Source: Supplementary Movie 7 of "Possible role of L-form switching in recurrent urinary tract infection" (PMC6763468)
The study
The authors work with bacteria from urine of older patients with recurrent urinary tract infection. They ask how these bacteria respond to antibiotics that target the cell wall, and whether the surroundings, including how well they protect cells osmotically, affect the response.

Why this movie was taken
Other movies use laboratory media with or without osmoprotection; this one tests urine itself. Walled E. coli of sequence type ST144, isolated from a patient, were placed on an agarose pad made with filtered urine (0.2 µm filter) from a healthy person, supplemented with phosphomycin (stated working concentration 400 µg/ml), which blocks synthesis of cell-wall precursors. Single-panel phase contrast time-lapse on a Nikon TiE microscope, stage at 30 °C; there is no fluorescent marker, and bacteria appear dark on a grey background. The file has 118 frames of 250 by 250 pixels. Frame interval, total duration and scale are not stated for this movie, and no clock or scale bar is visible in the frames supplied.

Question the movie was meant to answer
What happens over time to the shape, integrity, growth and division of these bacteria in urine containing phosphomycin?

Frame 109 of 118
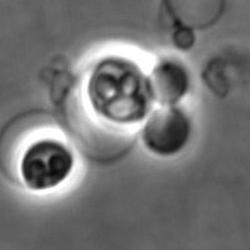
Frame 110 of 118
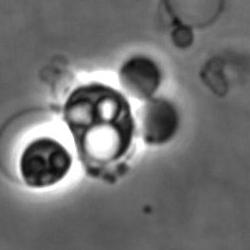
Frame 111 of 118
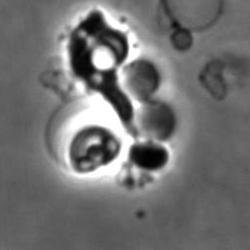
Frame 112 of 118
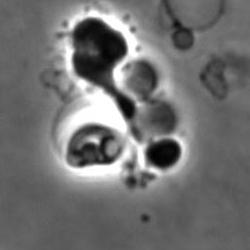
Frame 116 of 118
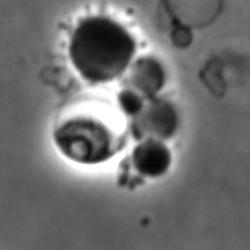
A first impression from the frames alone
Internal compartments disappear in steps as new external surface appears. Seen: at 110 the cell has several large clear compartments. At 111 one large clear sphere and a few small pale spots remain while the cell is extended. At 112 the large sphere has gone and by 114 the mother is nearly uniformly dark. The oval is already parted when the large sphere is lost, so opening of that sphere cannot have supplied the first separation; loss of the smaller compartments between 110 and 111 could have. Inference: infolded inner membrane may be a stored surface reservoir that unfolds or fuses outward. This gives a testable order of events that the summary did not separate.

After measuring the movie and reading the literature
Wall-less bacterium loses its shell, then its vacuoles
In one wall-less E. coli cell in urine (1 of 2 bubble-filled cells in the film) the clear outer shell disappears, the cell looks larger, and within two more frames it stretches, sheds pieces and has no internal bubbles left; whether the bubbles supplied new outside surface could not be shown.

The tests that would settle this (membrane dye, fluid marker, 3D imaging, more events) cannot be run on this film. There is one event, in 1 of 2 vacuolated cells, and 0 of 5 other movies repeats it; most offer no comparable cell.

What is seen: the central wall-less cell loses its clear compartments. At frame 110 it has at least three, the largest about 1,034 px; at 111 one large sphere and small pale spots; at 112 no discrete one; afterwards it is uniformly dark. Neighbouring focus is steady and the left cell shows compartments throughout. The oval is optically separate at 111, though a thin tether could remain.

The claimed order, small before large, is not established. The cell moved about 75 px between 110 and 111, and the 111 sphere could be the large one after losing half its area. The large compartment may therefore have contributed before the first separation.

The reader missed the preceding step. The clear shell around the cell at 109 is not seen at 110. A rim-depth test failed because beads also score, but the regular arc is lost. Projected area rises 40%, against 1.4% in the left cell, and the largest vacuole grows.

A membrane reservoir predicts more external area as vacuoles go. Estimates are 16,414 px2 at 110, 16,368 at 113 and 17,182 at 114, against about 23,000 expected. Against my reading, a cell half as thick as wide at 110 and round later could hide about 5,800 px2, and a tall cell at 109 would remove most of the earlier gain. External area also reaches 19,276 at 118, and the thresholded sum rises from 111 to 114. The reservoir is unsupported, not refuted.

I favour envelope failure followed by vacuole opening or collapse during deformation and pearling (about 50%). This is inference: no marker identifies either membrane, and a push to the cluster could have triggered everything. In Movie 3 one cell that lost its shell lysed, so survival is not general.

The paper names internal vesicles and outer-membrane bulges but not this event. Nearest opened is the Listeria L-form paper, with fluid-holding vesicles and pearling; Lelliottia spheroplasts have vacuoles, and E. coli L-forms lyse when drugs pop their outer membrane. What remains new is small: one E. coli cell in urine, no such drug added, phase dark for eight more frames after its shell disappears, with its vacuoles gone.

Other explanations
1. Vacuole membrane unfolds or fuses outward and feeds fragmentation (about 20%). For: loss overlaps fragmentation; thresholded external sum rises 13,400 (111) to 16,500 (114); flattening could hide the gain. Against: 110 already had 16,414; the 111 outline is irregular and underestimated; the rise continues after the vacuoles are gone, and the intact left cell also rises 6,975 to 8,125 between 112 and 115.
2. Vacuoles expelled or burst, their membrane lost as debris (about 15%). For: beads around the cell. Against: beads are already there at 110; automatic bead counts failed (24-25 false hits beforehand).
3. The bright 110 sphere is shell fluid wrapped by the cell (about 10%). For: 35% saturated pixels in that zone at 110, 0% at 109. Against: same two-above-one-below layout as the vacuoles at 109.
4. Rotation out of focus or masking by a thick dark cell (about 5%). Against: stable neighbouring focus; dark in every frame 113-118.
Any of these could have been triggered by a mechanical push: the cluster shifted by tens of pixels while debris further off stayed put.

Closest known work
Nearest opened: PMC5123018, Listeria L-forms: excess membrane makes invaginations holding outside fluid, tethers, pearling, and release of inner vesicles when the mother bursts. Same: vacuoles and pearling. Differs: Gram-positive, no outer membrane.
PMC7264237 (opened): Lelliottia spheroplasts with vacuoles and large periplasm; protoplasts remain usable after the outer membrane is removed by needle. It cites E. coli vacuoles as plasma-membrane-like and, when mature, not joined to the plasma membrane, which counts against simple unfolding.
PMC7991099 (opened): E. coli L-forms with swollen periplasm; on outer-membrane inhibition that membrane pops and cells lyse.
PMC10963365 (opened): Gram-positive protoplasts; hollow vesicles by invagination, daughters released by rupture.
Abstracts only: PMC4244569, PMC7434903, PMC4510147 (excess surface drives L-form division), PMC7590531 (vacuole growth).
Left as new: one E. coli cell in urine, without an added outer-membrane drug, whose visible shell goes and whose vacuoles then clear while it stays phase dark for eight more frames.

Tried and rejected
Fixed-threshold outline of the vacuolated cell breaks at 106-109; replaced by radial edges. Threshold sums above 95 in a check merge bodies and were dropped; its T=95 mother area at 115 (16,120) is an outlier. Method noise: the left cell falls 7.7% (7,224 to 6,670) across 110-111. Rim-depth score for shell loss failed at 110. Automatic bead counts failed. Movie 4 cell at 42-54 crumples but loses no discrete clear compartment. Movie 3 cell with a pale area leaves the field. Searches 35 and 36 gave nothing closer.

